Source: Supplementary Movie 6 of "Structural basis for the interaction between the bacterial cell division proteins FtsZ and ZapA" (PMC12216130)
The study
FtsZ is a tubulin homolog that polymerizes into protofilaments at the bacterial division site; ZapA is an FtsZ-associated protein that forms tetramers. Using purified Klebsiella pneumoniae proteins, the authors combine cryo-electron microscopy with high-speed atomic force microscopy (HS-AFM) to study how the two proteins interact.

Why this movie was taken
It is part of the single-molecule HS-AFM work, to follow filaments and ZapA over time. No cells are present. Wild-type FtsZ filaments were first adsorbed onto a mica surface, then ZapA (1.3 µM) was added to the observation buffer, with 1 mM GMPPNP, a GTP analogue. There is no fluorescent marker: a probe scans the surface in tapping mode, and in the usual AFM colour scale brighter means higher. Images are tilt-corrected and smoothed. Single panel, room temperature, 2 frames per second, printed clock 0 to 12.5 s, played at 3× speed. Scale bar 50 nm.

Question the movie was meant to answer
How do FtsZ filaments on the surface change over time in the presence of ZapA, and how are they arranged relative to one another?

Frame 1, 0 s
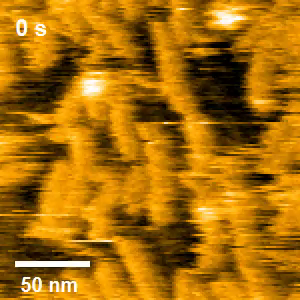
FtsZ, the bacterial tubulin homolog, stacks head to tail into protofilaments that form the scaffold of the division ring. GTP bound between subunits supports assembly, and in cells its hydrolysis drives turnover. Here GMPPNP, an analogue that resists hydrolysis, should slow that turnover, so changes may owe more to filaments sliding, bending, binding or detaching than to normal treadmilling. The ZapA tetramer is a dumbbell with a dimer head at each end of a coiled-coil core, and in other work each head binds one filament, so tetramers bridge filaments into ladder-like structures and loose bundles (PMC12754632). The movie asks whether filaments already adsorbed to mica rearrange this way when ZapA is in the buffer.

At 0 s FtsZ already forms a crowded, partly ordered layer. Several filaments run roughly parallel along one oblique direction, including a long, gently bent one bordering a bare patch of mica, while others branch off, meet or overlap, so the layer is a mesh rather than a regular bundle. Filaments look over 10 nm wide, more than a single protofilament of about 4–5 nm; the probe broadens them, so pairing cannot be judged from width. A few taller spots could be bound ZapA, crossing filaments or clumped protein; height alone cannot identify them. One frame cannot show whether ZapA caused the alignment.

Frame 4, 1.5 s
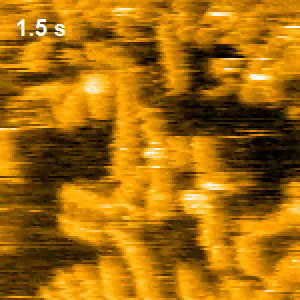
Two short FtsZ filaments come together as a parallel pair at lower left, the first clear side-by-side arrangement on nearly bare mica. At 0.5 s that ground holds an oblique piece and streaks of loose protein, at 1 s one short filament, and at 1.5 s two, about 20 nm apart and touching neighbours at their right ends. Filaments packed directly together would lie only a few nanometres apart, so this gap leaves room for a bridge. In other work ZapA holds filaments 11–18 nm apart (PMC7721900). Landing or sliding of a second filament into register is the likely route; surface anchoring could hold both too.

Elsewhere pieces leave or shift while total coverage hardly changes. The long bent filament beside the bare patch no longer runs unbroken; its upper part ends in a stub, roughly 30 nm from the next segment. Losses this large within single 0.5 s frames, with slowly hydrolysed GMPPNP, fit breakage, detachment or sliding of whole pieces better than subunit-by-subunit treadmilling. The probe may help dislodge weak pieces, and a filament moving mid-scan can look abruptly cut.

Near the centre, other filaments lie side by side under crowding, where alignment says less about ZapA. The tall spot on the upper-left cluster has stayed put so far; its identity is uncertain.

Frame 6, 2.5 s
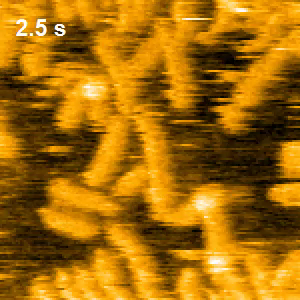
The FtsZ mesh separates into short, individually mobile pieces. The two neighbours near the centre, side by side at 1.5 s, now splay from a shared upper junction, the left one as a segment about 45 nm long. Their alignment was therefore transient and weak evidence for ZapA crosslinking. The filament beside them over the bare patch is gone by 2 s, again too abrupt for subunit-by-subunit loss.

FtsZ also appears on new ground: in the upper right, an oblique filament replaces a disordered cluster at 2 s and reaches further over bare mica by 2.5 s. Sliding or capture of a loose piece is likelier than growth, though annealing is possible.

By contrast, the lower-left pair outlives its surroundings. By 2.5 s neighbouring filaments have drawn back from its right end, yet both members stay parallel, about 20 nm apart, so contact with the mesh is not what aligns them. The strip between them also stands higher than the mica outside, as expected if protein spans the gap, although probe broadening and smoothing raise it too. ZapA bridging is the best candidate; separate anchoring to mica remains possible. Both persistent tall spots sit where filaments meet, as expected of either crossings or bound ZapA.

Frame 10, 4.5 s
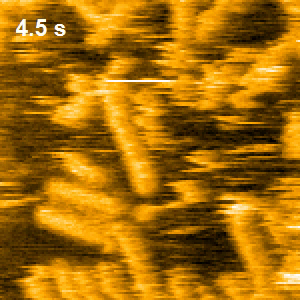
FtsZ filaments keep exchanging as whole pieces on the mica while the lower-left pair holds and shows its best evidence yet of a link. At 4 s its gap contains faint rungs roughly 8–11 nm apart, close to one per two FtsZ subunits; ZapA striations 7.9 nm apart were seen in other FtsZ bundles (PMC7721900). Scan noise could mimic such faint features, so ZapA rungs are probable rather than proven.

The pair keeps its spacing near 20 nm while its ends swap contacts. At 4 s the upper member bends into the steep filament below, almost as one continuous strand; by 4.5 s that contact is broken and the lower member reaches toward it instead. A third short piece lies roughly parallel above by 4.5 s. An existing pair may align newcomers, as bridging would predict, but crowding could too.

Near the centre, both splayed filaments are lost or fragmented by 3 s. A new one appears, ragged, at 4 s and is straight and sharp by 4.5 s, roughly 75 nm long. That suggests a filament landing and settling, or pieces annealing, more than end growth.

The upper-left tall spot is gone by 4 s as its cluster reorganises. The right-hand spot stays at its filament's upper end after the joining segment leaves, and both shift by about 20 nm at 4.5 s, favouring attached protein, possibly ZapA, over a simple crossing.

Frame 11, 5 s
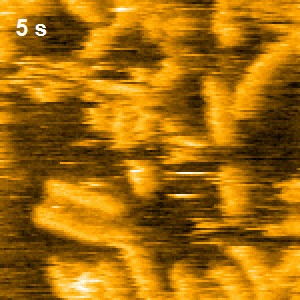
FtsZ filaments break or lose whole sections while anchored parts hold. The straight central filament keeps its lower end in place, but only about 25 nm remains; disordered protein occupies its upper path. At about 4.4 nm per FtsZ subunit, known from other work, roughly ten subunits per protofilament left the line within 0.5 s, fitting fracture, or one end swinging free, better than slow end disassembly under GMPPNP.

The right-hand filament also shortens from its upper end, taking the tall spot with it, so the spot's link to ZapA remains a guess. Two short, steep pieces now lie roughly in line above it, perhaps landed or displaced fragments.

The lower-left pair keeps its spacing, but its third neighbour is largely gone, weakening the idea of recruited alignment. The lower member now runs into the filament below through a bend, the same filament that met the upper member at 4 s. Changing partners within a second fits end-to-end contact or a weak joint better than stable annealing. The pair's own separation, near 20 nm, does not change as this contact moves from one member to the other, so whatever holds the two apart acts between them, or between each and the mica.

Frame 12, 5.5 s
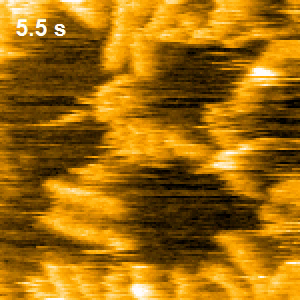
FtsZ clears from the middle of the field while the lower-left pair holds. The central filament's anchored stub and the short steep filament to its right are both gone within 0.5 s, joining the bare mica into one larger patch. Loss of whole pieces again fits detachment or sliding, with some help from the probe possible.

The lower-left pair keeps its roughly 20 nm spacing, and the filament that met its lower member is gone altogether, leaving that member with a free end. A neighbour attached at 5 s can thus leave whole without pulling the pair apart, as expected if side-to-side links between the two outlast a weak end contact. Near the top, two steep filament ends now lie side by side, closer together at about 15 nm. ZapA bridging is possible there too, but the spacings differ and the new pair may not last.

On the right, FtsZ pieces form a kinked, branching chain, with new tall spots on the oblique filament and at a junction. The junction spot could be overlapping filaments; either could be bound ZapA or clumped protein.

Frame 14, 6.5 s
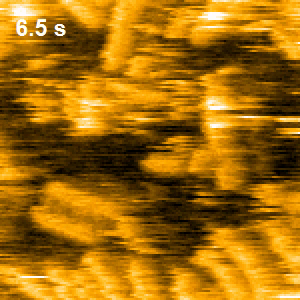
FtsZ forms a second side-by-side array at lower right. The lone filament there at 5.5 s has a roughly parallel neighbour by 6 s, and by 6.5 s three gently curved filaments lie side by side. The two best-resolved members are about 16 nm apart, somewhat closer than the lower-left pair at about 20 nm. Landing or sliding of whole filaments into line explains this better than growth. ZapA bridging could set such gaps, with some tolerance in the link or in how each filament lies on mica; crowding remains possible here and no link is resolved.

The lower-left pair briefly loses its parallelism at 6 s, when the two converge toward one end, then realigns at a steeper tilt with similar spacing. That fits a flexible link, or separate surface anchoring. The upper member gains a bent extension, while the lower one shortens.

Near the top, the other pair fails: its left filament swings aside and back, and only a short piece represents its partner. On the right, a smooth, steep filament replaces the kinked chain by 6 s, then carries two tall, streaky spots at 6.5 s. These may be loosely bound protein, possibly ZapA.

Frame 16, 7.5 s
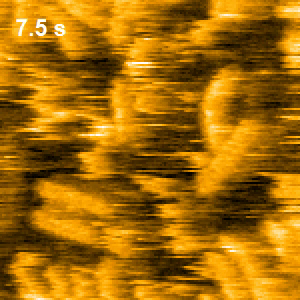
FtsZ filaments bend, shift and swap partners within half a second. On the right, the two tall spots are gone by 7 s while the filament beneath remains as a smooth arc. Its upper part still holds at 7.5 s, so those spots were transient additions, perhaps ZapA or loose protein, and not needed to hold it there. Single ZapA molecules stayed on FtsZ bundles for only about 1 s in a membrane reconstitution (PMC6917738), so such brief visits would be unsurprising. A straight filament roughly 60 nm long then meets or crosses the arc's lower end at a steep angle, more likely landed or swung into place than grown.

Near the centre, a steep filament appears at 7 s with an abrupt sideways step partway down, probably a slip or break during the scan, and a shorter piece joins its foot to the arc's. By 7.5 s only a streaky, displaced piece remains nearby, so this chain was end contacts, not a lasting polymer.

The lower-left pair stays side by side, though its bent extension separates as a short piece at 7 s and is then lost. At lower right, the third filament gives way to a clump while the closer two persist. A comb of short, nearly parallel ends still lines the lower edge, as it has since 0.5 s. Local side-by-side order thus outlasts lone filaments, as ZapA bridging predicts, but crowding remains possible in the comb.

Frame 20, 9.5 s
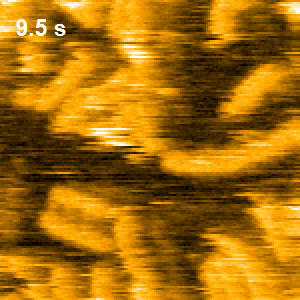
FtsZ builds or draws in a longer filament on the right. The straight filament touching the arc is about 55 nm long at 8 s, reaches about 65 nm at 8.5 s and runs out of the field by 9 s; at 9.5 s it, or a successor on nearly the same track, curves smoothly over about 100 nm with its free lower end some 20 nm further on. Its upper end first gains length beside loose pieces, so annealing with one of these, followed by sliding into view, explains the change better than subunit growth under GMPPNP; a new arrival is possible. The arc keeps contact until 9 s and is gone by 9.5 s, when a separate oblique filament lies near its former upper end. The smooth bend shows flexibility; it need not report GTP hydrolysis.

At upper left, steep neighbours about 30 nm apart at 8 s give way to oblique ones by 9.5 s. That gap and the quick rearrangement argue against tight bridging there. The lower-left pair stays together while changing length and tilting almost flat at 9 s, then back, with spacing of about 17–20 nm; a steep filament meets its right end by 9.5 s. Tilting as a unit is what coupled filaments should do, which favours ZapA bridging over separate anchoring, though no link is resolved here. Roughly parallel filaments also persist at lower right.

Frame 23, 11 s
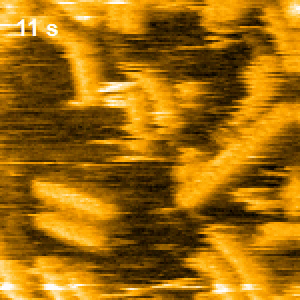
The long FtsZ filament on the right swings and straightens as one piece. It is a smooth arc at 9.5 s, flattens over the next second, and lies almost straight and steeper by 11 s, its free lower end having moved roughly 30 nm. Staying continuous through this motion favours a single flexible polymer over pieces in mere contact. Bending and straightening within 1.5 s with GMPPNP is probably thermal motion and changing surface contacts, perhaps with a nudge from the probe. A tall cluster beside its lower end at 10.5 s is gone by 11 s, so any ZapA there bound only briefly.

The separate filament above extends or slides down beside it by 10.5 s, though the two converge rather than run parallel.

The lower-left pair sheds its steep neighbour by 10 s yet keeps its spacing, so it does not need that contact. The upper-left array breaks up, while two parallel filaments are clear again at lower right. This remains compatible with reversible ZapA bridging, but unproven.

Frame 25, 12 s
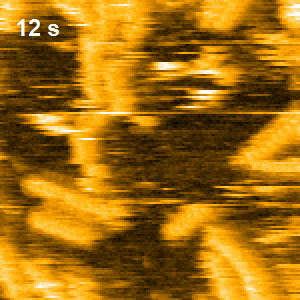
FtsZ's long right-hand filament breaks, retracts or folds while side-by-side arrays persist nearby. It is smooth and continuous at 11.5 s, but by 12 s its lower 50 nm or so has left its path. An oblique piece about 35 nm long now lies just below that path, touching the lower-right pair; it could be the broken-off end, or a new arrival. At the same moment a second stretch of filament meets the remaining part's tip at a sharp angle and runs back out of view. That stretch could instead be the missing end folded over at a kink, or an unrelated filament; one frame cannot decide. Each reading but an unrelated newcomer with retraction implies a weak or strongly flexible point, possibly an annealed joint. Where two filaments do meet this way, contact does not mean parallel alignment.

At upper centre, disordered protein resolves into three steep, roughly parallel filaments by 11.5 s, spaced about 18 nm, then crowds into a broader strand reaching toward the lower-left pair. That pair keeps its spacing as its upper member lengthens by some 15 nm, so sliding or annealing along one member does not disturb the gap. The lower-right pair survives a tall, transient spot, possibly ZapA. Recurring spacing supports reversible bridging, though no link is resolved here.

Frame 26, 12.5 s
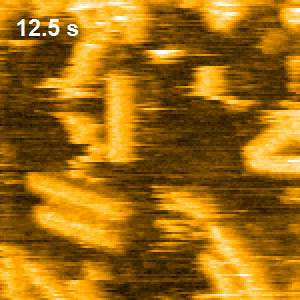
FtsZ's crowded strand at upper centre comes apart. Its left part swings into an oblique, frayed end, and a straight, steep filament about 60 nm long now stands alone with both ends free. Separation within 0.5 s suggests few or weak lateral links there, so that crowding was not a stable bundle. The small pieces beside it may be fragments.

The lower-left pair keeps its spacing while its lower member extends by roughly 10–20 nm, nearly matching its partner, more likely by sliding or annealing than by slow end growth. The lower-right pair also persists. The oblique piece above it gives way to one nearly in line with the pair's right member, perhaps by pivoting about their contact.

On the right, the sharp contact becomes a rounded, closed tip. Having the two arms still joined after another 0.5 s makes one strongly bent filament somewhat likelier than two ends touching by chance, but either is possible.

Overall, single filaments break, move and exchange, while a few side-by-side pairs outlast them at gaps wide enough for a bridge. The lower-left pair has stayed together for 11 s, with faint rungs at 4 s, which makes reversible ZapA bridging the likeliest cause. Without a ZapA-free comparison here it is not proven.

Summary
FtsZ stacks into flexible protofilaments. GMPPNP should slow hydrolysis-driven turnover, and in other work ZapA tetramers bridge neighbouring filaments into ladder-like bundles (PMC12754632). At 0 s, FtsZ covers much of the mica as a crowded, partly aligned mesh. It then loosens into short pieces that land, slide, break or detach, often within 0.5 s, which is too abrupt for ordinary subunit-by-subunit exchange. A central filament about 75 nm long is sharp at 4.5 s and gone by 5.5 s. On the right, a filament reaches about 100 nm by 9.5 s, straightens by 11 s, then breaks, retracts or folds by 12 s.

Against this turnover, two short filaments come side by side at lower left between 1 and 1.5 s and stay paired to 12.5 s, apart from a brief loss of parallelism at 6 s. A lower-right array forms by 6–6.5 s and recurs to the end, whereas the crowded strand at upper centre separates between 12 and 12.5 s. Tall spots come and go; some may be ZapA.

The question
The movie answers this largely. With ZapA present, FtsZ filaments change mainly as whole pieces and order is local: parallel pairs and small arrays coexist with crossings, steep contacts and lone filaments. The lower-left pair holds about 20 nm between axes for 11 s; the lower-right pair is closer, about 16 nm. Both gaps are far wider than the roughly 6 nm of close-packed filaments in the companion movie of diffusing protofilaments, and compatible with ZapA-linked filaments elsewhere, 11–18 nm apart (PMC7721900). At 4 s faint rungs about 8–11 nm apart cross the lower-left gap.

The authors present this movie as ZapA-mediated crosslinking, and the pair's formation, spacing and lifetime fit that. The frames alone do not prove it: ZapA is unlabelled, the rungs are clear only around 4 s and close to scan noise, and there is no ZapA-free comparison at the same density. Surface anchoring or, in dense regions, crowding could contribute.

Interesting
1. The lower-left filaments keep about 20 nm between their axes while their lengths, tilt and end contacts change. In other work a ZapA molecule stays on FtsZ bundles for only about 1 s (PMC6917738), so several links in turn may keep the pair together while each is replaced. I am confident of the spacing and lifetime, less of the cause. Measuring both without ZapA, with an FtsZ mutant that cannot bind it and at several ZapA concentrations would test this.

2. FtsZ coverage falls from roughly 60% to 40% of the field between 0 and 12.5 s, yet some pairs remain. Pairing might slow detachment, or ZapA binding might weaken filament contact with mica. The net loss is clear, but probe force could cause it. Varying tapping force and scan rate, with and without ZapA, and imaging unscanned areas would help.

3. The right-hand FtsZ forms a sharp V at 12 s and a rounded, closed tip at 12.5 s. It could be one filament folded back, implying a flexible or weak site, or two touching ends. I am unsure, because the joint appears in only two frames at the edge of the field. Faster imaging and curvature measurements with different nucleotides could distinguish these.

